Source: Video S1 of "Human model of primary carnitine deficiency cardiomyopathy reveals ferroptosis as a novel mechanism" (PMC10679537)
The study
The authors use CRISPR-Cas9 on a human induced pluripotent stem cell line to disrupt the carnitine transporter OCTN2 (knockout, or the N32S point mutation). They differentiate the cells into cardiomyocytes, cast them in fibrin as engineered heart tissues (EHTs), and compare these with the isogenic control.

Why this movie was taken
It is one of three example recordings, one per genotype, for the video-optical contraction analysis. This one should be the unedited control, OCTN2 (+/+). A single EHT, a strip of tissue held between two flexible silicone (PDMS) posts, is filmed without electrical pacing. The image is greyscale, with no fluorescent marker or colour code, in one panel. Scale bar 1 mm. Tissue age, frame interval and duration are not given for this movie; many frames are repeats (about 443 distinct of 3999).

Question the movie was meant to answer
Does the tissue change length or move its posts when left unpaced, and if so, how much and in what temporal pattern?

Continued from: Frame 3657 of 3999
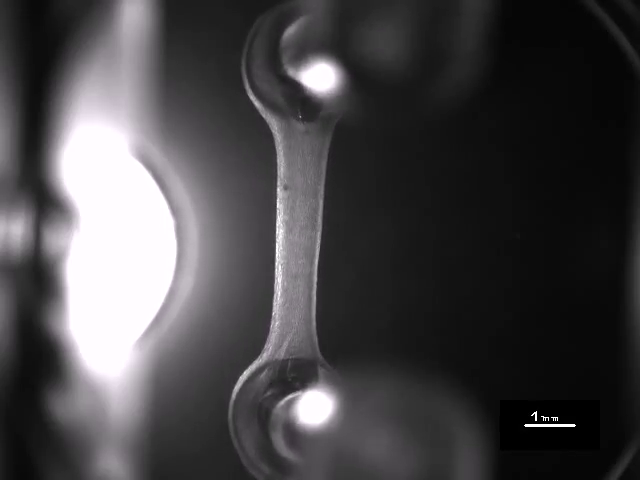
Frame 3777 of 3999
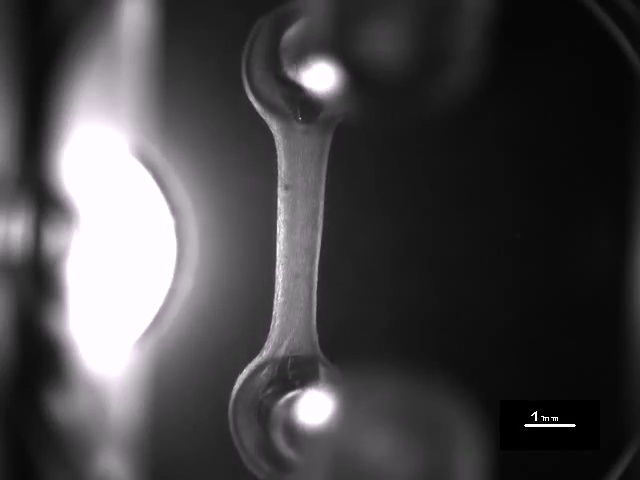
The muscle fires the spontaneous beat due near 3750 and has almost finished relaxing by frame 3777. It rests through 3717 without extra twitches, begins to shorten near 3733 and peaks near 3750, with the lower post head drawn in by about 0.5 mm and the upper by nearly 0.4 mm. Frame 3737 catches early shortening, while at 3757 the lower head is past its peak but still more than 0.4 mm inward. By 3777 only about 0.04 mm of pull remains at each head, probably the last cross-bridges detaching.

The tissue reaches its peak in about 15 frames and takes about 25 to lose most of that shortening, so relaxation is again slower than activation even with the recoiling posts helping. Calcium removal and cross-bridge detachment probably set that pace, leaving a small tail.

The beat comes about 175 frames after the previous one, so pacemaker-like activity is keeping time; the next is due near 3930.

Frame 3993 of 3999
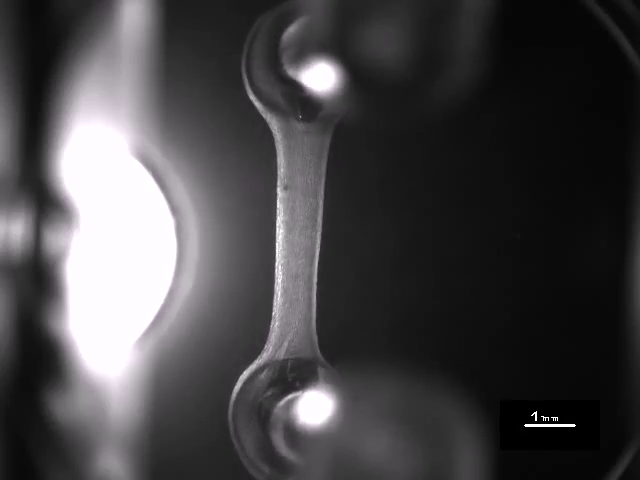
The muscle fires the beat due near 3930, then ends the recording in diastole. It gives up nearly all of the pull left at 3777 by 3813, so that residue was again a relaxation tail, and rests through 3885. At 3921 it is still shortening, with the lower post head about 0.3 mm inward and the upper just over 0.2 mm, and it peaks a few frames later at the usual 0.5 and nearly 0.4 mm. By 3957 only about 0.05 mm of pull remains, and it is at rest at 3993.

Over the recording, 23 beats come about 176 frames apart, with intervals from about 168 to 188 frames. This tissue therefore starts its own regular contractions, shortening by about 19% and recovering almost completely each time, with no loss of force; its resting length has changed by only about 0.01 mm. Pacemaker-like cells probably set that rhythm, but the fuel and the presumed carnitine uptake behind it remain unseen.

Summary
This engineered heart muscle beats on its own: its cardiomyocytes shorten together, bend both posts inward, and are re-stretched by the recoiling posts as they relax. It makes 23 beats, peaking from about frame 50 to 3928 and on average 176 frames apart, with none skipped or added. Each contraction takes about 42 frames, rising faster than it relaxes, and is followed by a long quiet diastole. Resting length differs by only about 0.01 mm between the start and the end, so residual tension did not accumulate visibly; 1129 catches relaxation, and 1449, 2505 and 3033 early shortening.

In other iPSC-derived cardiomyocytes, pacemaker-like depolarisation spreads through gap junctions and triggers calcium release and cross-bridge cycling. That probably drives these beats, but voltage, calcium and fuel use were not recorded.

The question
The movie answers this clearly for motion and pattern. The unpaced tissue shortens and moves its posts. At each peak the lower head is drawn in by about 0.49 mm and the upper by 0.37-0.40 mm, together 0.85-0.89 mm of about 4.7 mm, or 19%. That amount varies by only a few percent from first beat to last. Frames such as 1476, 2352 and 3238 looked weaker only because they were taken off-peak. Without the frame interval there is no beat rate, and without post stiffness no force. The paper's two other example tissues are shorter and also beat steadily, with total shortening of about 0.5 and 0.25 mm. The published description gives knockout tissues lower force and a shorter resting length, so this longest, most strongly shortening strip fits the control. One tissue per genotype cannot establish the effect.

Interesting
1. The beat interval varies little, from about 168 to 188 frames with a standard deviation near 4.5, or 2.5%. One dominant pacemaker-like region probably leads. Optical voltage mapping could locate the origin. HCN-channel block or a sodium-calcium exchanger inhibitor could test the mechanism; in other engineered heart tissues exchanger block also raises force (PMC9368200), so rhythm and force should be read separately.

2. The lower post moves about a quarter farther in every beat. A softer post or different tissue height on it is likelier than stronger cells at that end, because muscle in series pulls almost equally on both. Tissue height on the post is a known source of error in such devices (PMC12683227). I am confident of the difference, less of the cause. Calibrating each post and remounting the tissue in reverse would separate them.

3. Relaxation takes about 18 frames against 12 for shortening, in all 23 beats, and leaves a small tail (about 5% of the pull some 30 frames after the peak) that fades over the next tens of frames. The muscle then rests with no visible aftercontractions. This suggests effective calcium removal; whether the tail is slow cross-bridge detachment or viscoelastic drag is uncertain. Faster imaging with a calcium indicator, SERCA inhibition, and passive stretch tests would help. Repeating these with fatty acids as the main fuel would test dependence on carnitine.

